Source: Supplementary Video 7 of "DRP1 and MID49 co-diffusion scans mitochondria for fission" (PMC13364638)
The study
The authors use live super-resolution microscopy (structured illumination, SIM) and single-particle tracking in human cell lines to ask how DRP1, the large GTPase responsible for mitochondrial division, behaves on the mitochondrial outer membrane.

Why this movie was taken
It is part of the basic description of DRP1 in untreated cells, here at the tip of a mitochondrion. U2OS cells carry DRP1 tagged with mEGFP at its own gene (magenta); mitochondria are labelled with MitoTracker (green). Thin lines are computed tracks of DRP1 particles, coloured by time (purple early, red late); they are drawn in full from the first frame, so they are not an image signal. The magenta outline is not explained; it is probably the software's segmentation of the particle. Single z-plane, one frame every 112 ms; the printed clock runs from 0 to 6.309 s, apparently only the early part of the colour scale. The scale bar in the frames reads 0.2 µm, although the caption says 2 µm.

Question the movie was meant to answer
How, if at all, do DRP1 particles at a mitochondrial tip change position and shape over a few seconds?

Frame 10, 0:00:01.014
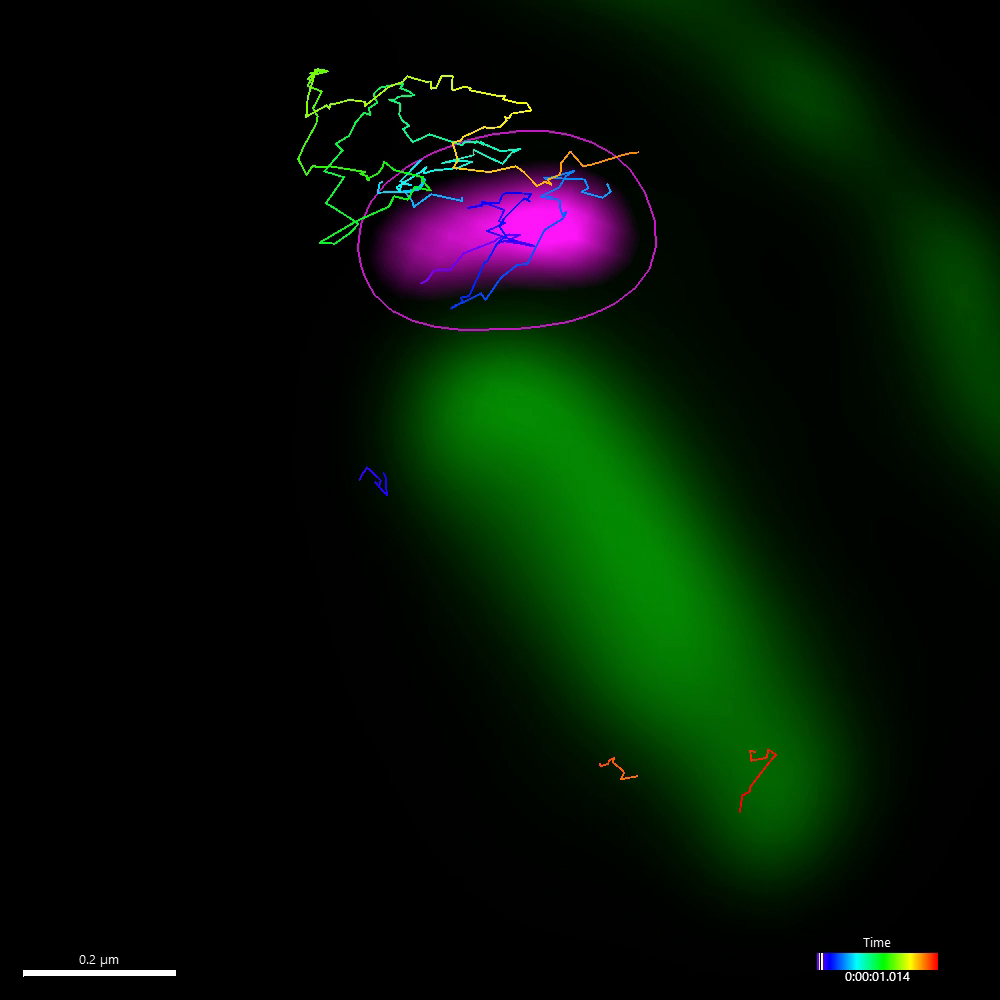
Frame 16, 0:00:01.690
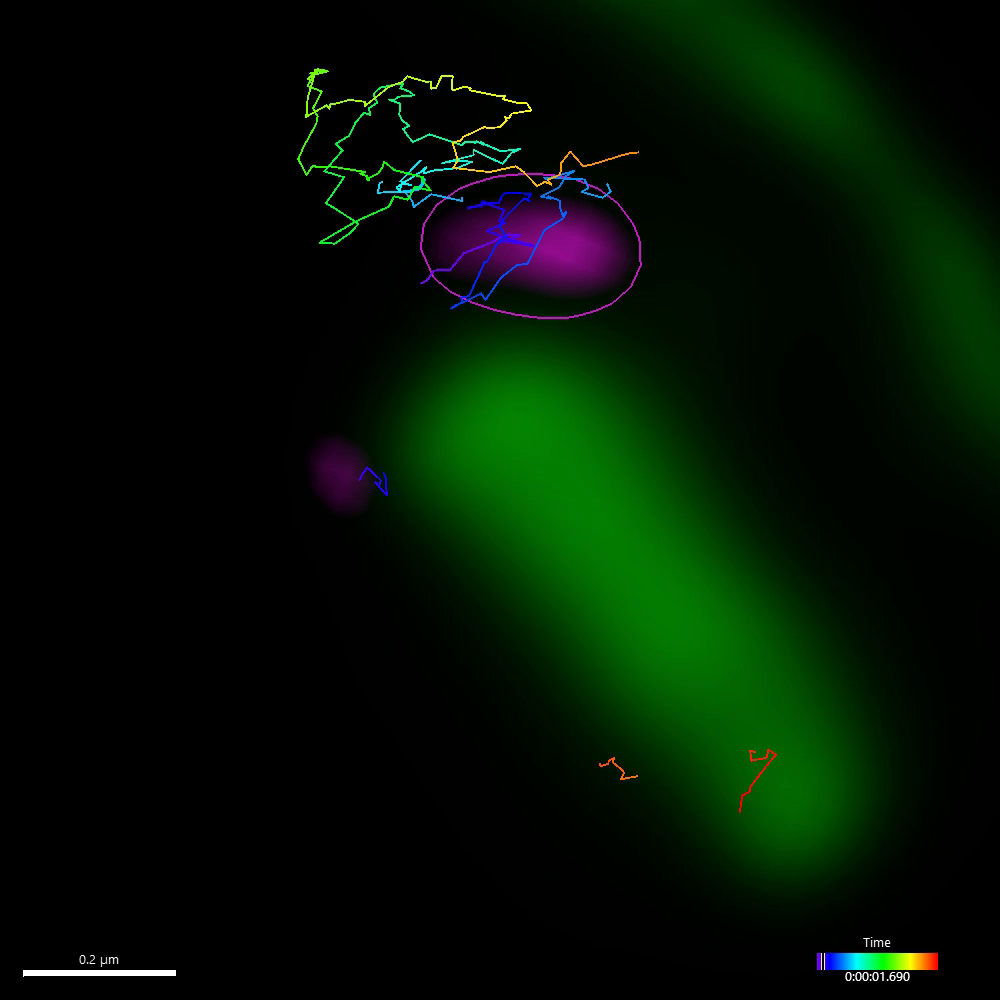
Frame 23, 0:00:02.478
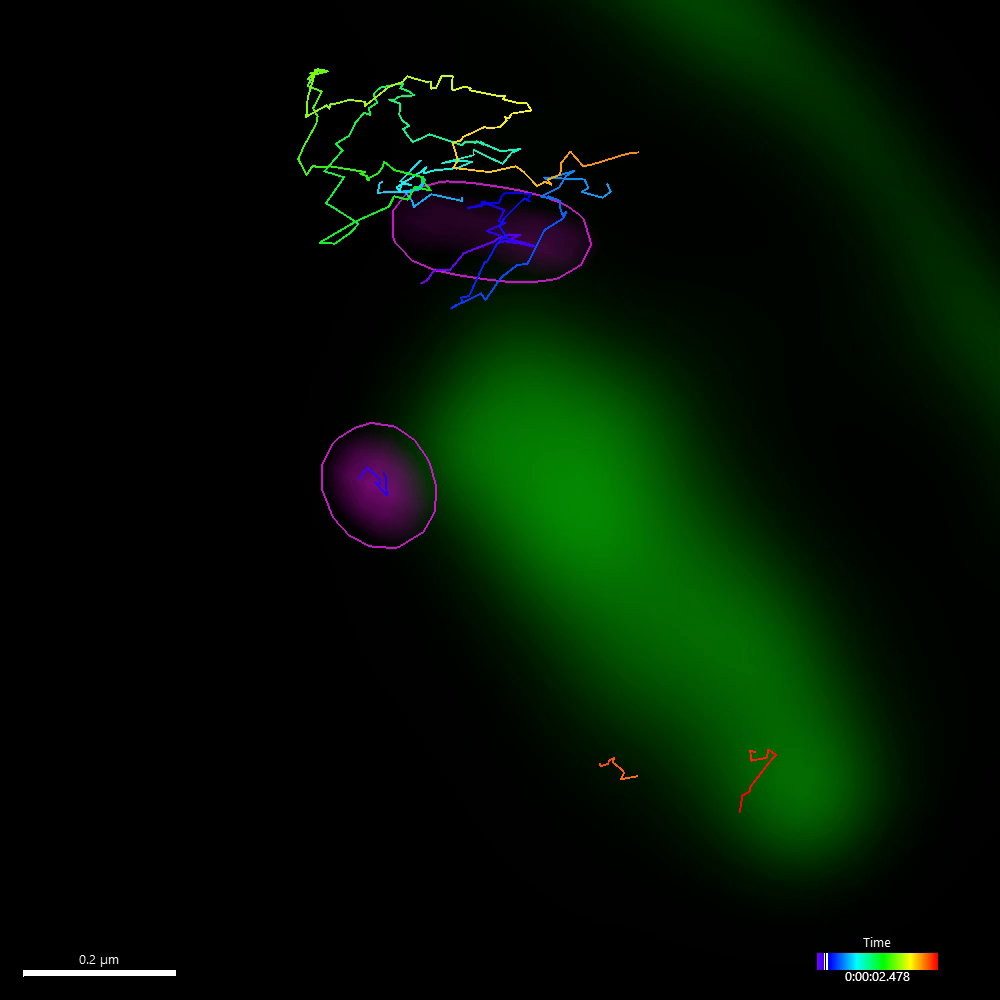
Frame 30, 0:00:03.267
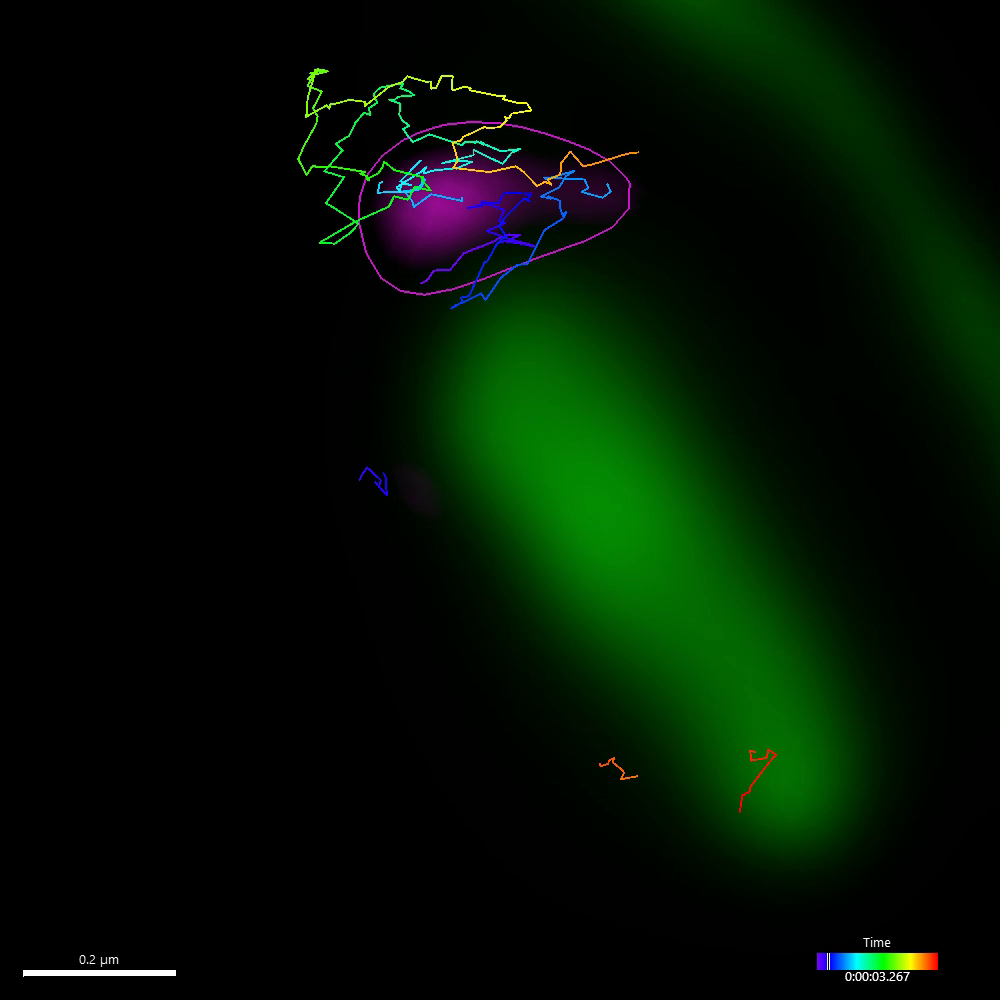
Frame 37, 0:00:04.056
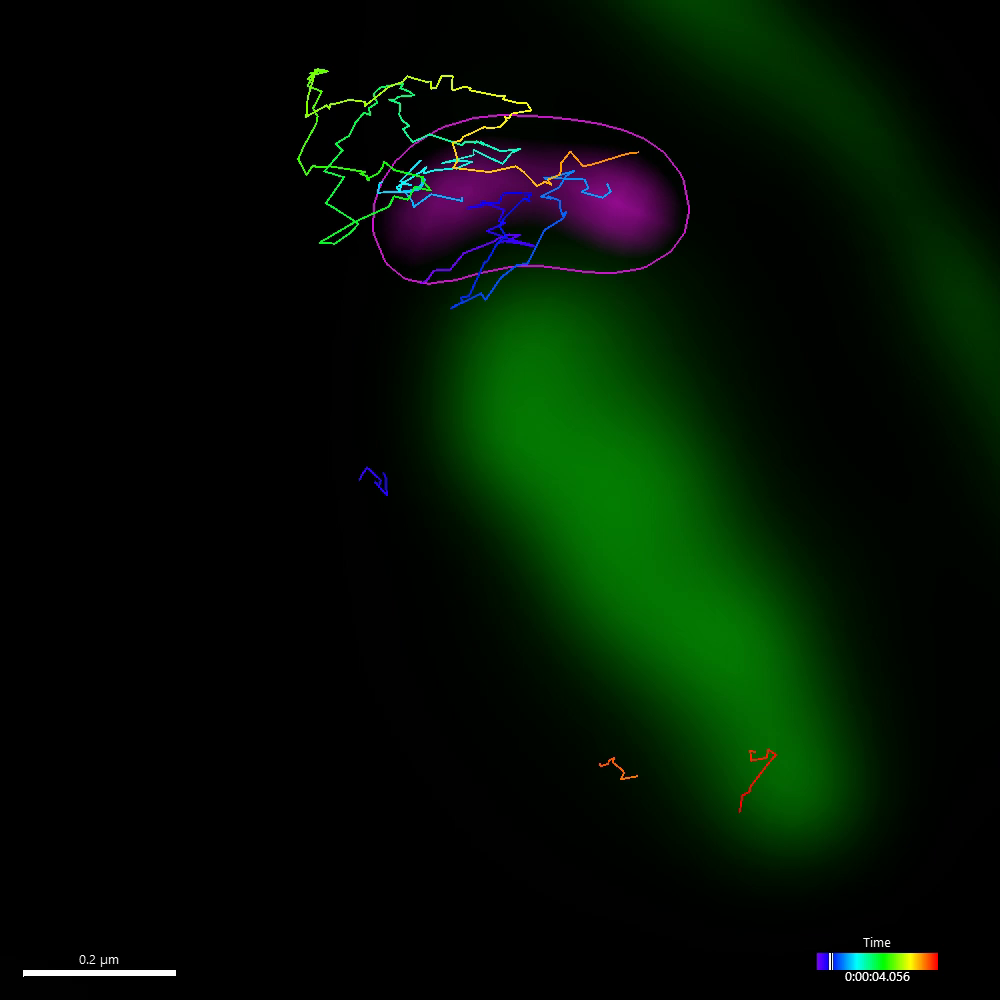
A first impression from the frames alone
Cap and flank spot exchange visible DRP1 and then switch back within one frame, with no bridge. Seen: the cap drops by frame 19 and is only a trace near frame 26, while the flank spot brightens. Between frames 28 and 29 the spot collapses and a dense lobe appears at the tip. No DRP1 is seen between them, and the tip gains more than the spot loses. Known: direct travel would be far faster than the DRP1 cluster motion reported elsewhere (as cited in the notes). Inference: the two sites may be parts of one three-dimensional curved assembly swinging through focus. Alternatives are competition for a small local pool with exchange through the cytosol, or coincidence.

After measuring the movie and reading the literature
Tip protein and side spot briefly trade brightness
At one mitochondrion, in one movie, a patch of the mitochondria-cutting protein DRP1 at the tip dimmed while a spot on its side brightened, then both reversed within a tenth of a second; equally large jumps of the tip with no partner argue against protein passing between the sites, but the cause was not tested.

What is missing first: no z-stack or raw phase images exist for this event, so no cause could be tested. The claim rests on one event at one tip; 0 of 3 other movies clearly repeat it.

DRP1 sits on this mitochondrial tip as a bright, bent cap, and for under two seconds a second spot appears on one flank. The first reader's description holds. The cap fades from 1557 units (frame 15) to 69 (frame 26), while the spot rises from nothing to 571; between frames 28 and 29 the spot drops from 493 to 33 and the cap jumps from 150 to 810. The result does not depend on the display cut-off. It is the largest relative magenta change of the movie, while mitochondrial green changes normally, so it is not a cut or a whole-field focus jump. No bridge is displayed, although faint structure elsewhere is.

The word "exchange" is not supported. The spot first shows at frame 16; the cap had by then already lost two thirds of its signal with no partner. Visible DRP1 is not conserved, running from 4403 to 573 and back to 3414. Six one-frame cap changes larger than the swap's occur when no spot exists. Anticorrelation survives removal of the swap step (r=-0.55, p=0.024), but not in frames 19-28 alone (p=0.10), and the window was picked after seeing the event.

Travel from spot to tip is very unlikely: 0.36 um in 112 ms, against about 0.037 um expected from the paper's diffusion coefficient, which however excludes tips. Cytosolic exchange conflicts with the photoconversion result of minimal subunit exchange.

The account I favour, at 45%, is geometry. The cap changes between a bar and an L whose limb runs down the same flank to the edge of the spot's place, and the paper describes arcs, lines and rotation at tips. In one z-plane with background clipped to zero, DRP1 tilting through focus would brighten and fade without conservation. Against this, limb and spot never overlap, green shows no matching step, and a turn within 112 ms would itself be fast. Chance timing (30%) and SIM2 reconstruction effects (19%) remain open.

In Video 1, 99 nearby pairs were uncorrelated, and vanishing spots gave only a weak excess, 7 of 39 against 8%. A persistent tip in Video 2 never changed by more than 31% per frame.

The paper appears to show this tip in Fig 1c as rotation and does not mention the alternation in what was read. Ji et al. describe slower merging and splitting of Drp1 puncta. The event is real in the pixels, but a single thin-section example of unknown cause deserves low interest.

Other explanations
(1) Independent spot, coincidental timing: about 30%. For: a single event; partnerless cap jumps of the same size; near pairs uncorrelated in Video 1; frames 19-28 alone not significant. Against: r=-0.55 remains without the swap step, in a window chosen after seeing it.
(2) Nonlinear SIM2 reconstruction moving intensity between nearby structures, or motion during the raw exposures: about 19%. For: steps are abrupt and magenta-only; SIM2 processing is stated; that axial motion can cause SIM artefacts is stated in an abstract (PMC8072201, a check, not opened); weak excess of vanish-and-gain steps in Video 1. Against: the spot is present for about 13 frames; no significant periodicity in this movie (best 3.4 frames, power 0.19 against 0.24 at the 95% permutation level). Untestable without raw frames.
(3) True exchange through the cytosol or competition for a small pool: about 5%. For: the anticorrelation. Against: total not conserved and cap falls long before the spot; photoconversion finds minimal subunit exchange, although the paper cannot exclude exchange by small unseen oligomers.
(4) A cluster travelling from spot to tip: about 1%. At D=0.003 um2/s the r.m.s. step in 112 ms is about 0.037 um, ten times less than 0.36 um; the cap also gains more than the spot lost. Caveat: that D excludes mitochondrial ends.

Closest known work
PMC13364638 (source, opened): same tip; reports rotation at tips and stable oligomers; differs in treating the signal as tracks, with no cap/spot intensity trade. PMC4755738 (Ji 2015, opened), the nearest other paper: gene-edited GFP-Drp1 in U2OS merges and splits on mitochondria and is in equilibrium with cytosol; same reversible redistribution in general, but 3 s frames and merging puncta, not a bridgeless swap at 0.1 s. What is left as new is only this one alternation, cause unknown. PMC7479153 (abstract only): GFP-tagged Drp1 forms disassembly-refractory puncta, which argues against disassembly and reassembly in 112 ms. PMC8072201 (abstract only): axial sample motion causes artefacts in SIM. Searches in checks found no report of a tip-flank alternation.

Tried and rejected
Rolling-window reconstruction periodicity: not significant in the main movie. The same test detected a strong two-frame alternation in Videos 2 and 3, in both channels, cause unknown, so the test works, but it also warns that frame-to-frame changes in these movies can carry a technical component. Splice, repeat or whole-field focus jump: rejected by the normal green change. First neighbour-gain test in Videos 1-3 (21/60, 9/25, 23/67 against 6-14%) went towards a link, but was discarded because merges and splits inflate it; a stricter version left 7/39, 0/1, 0/3. The persistent tip in Video 2 changes smoothly (median 4%, maximum 31% per frame), so jumps as in the main movie are not universal at tips.

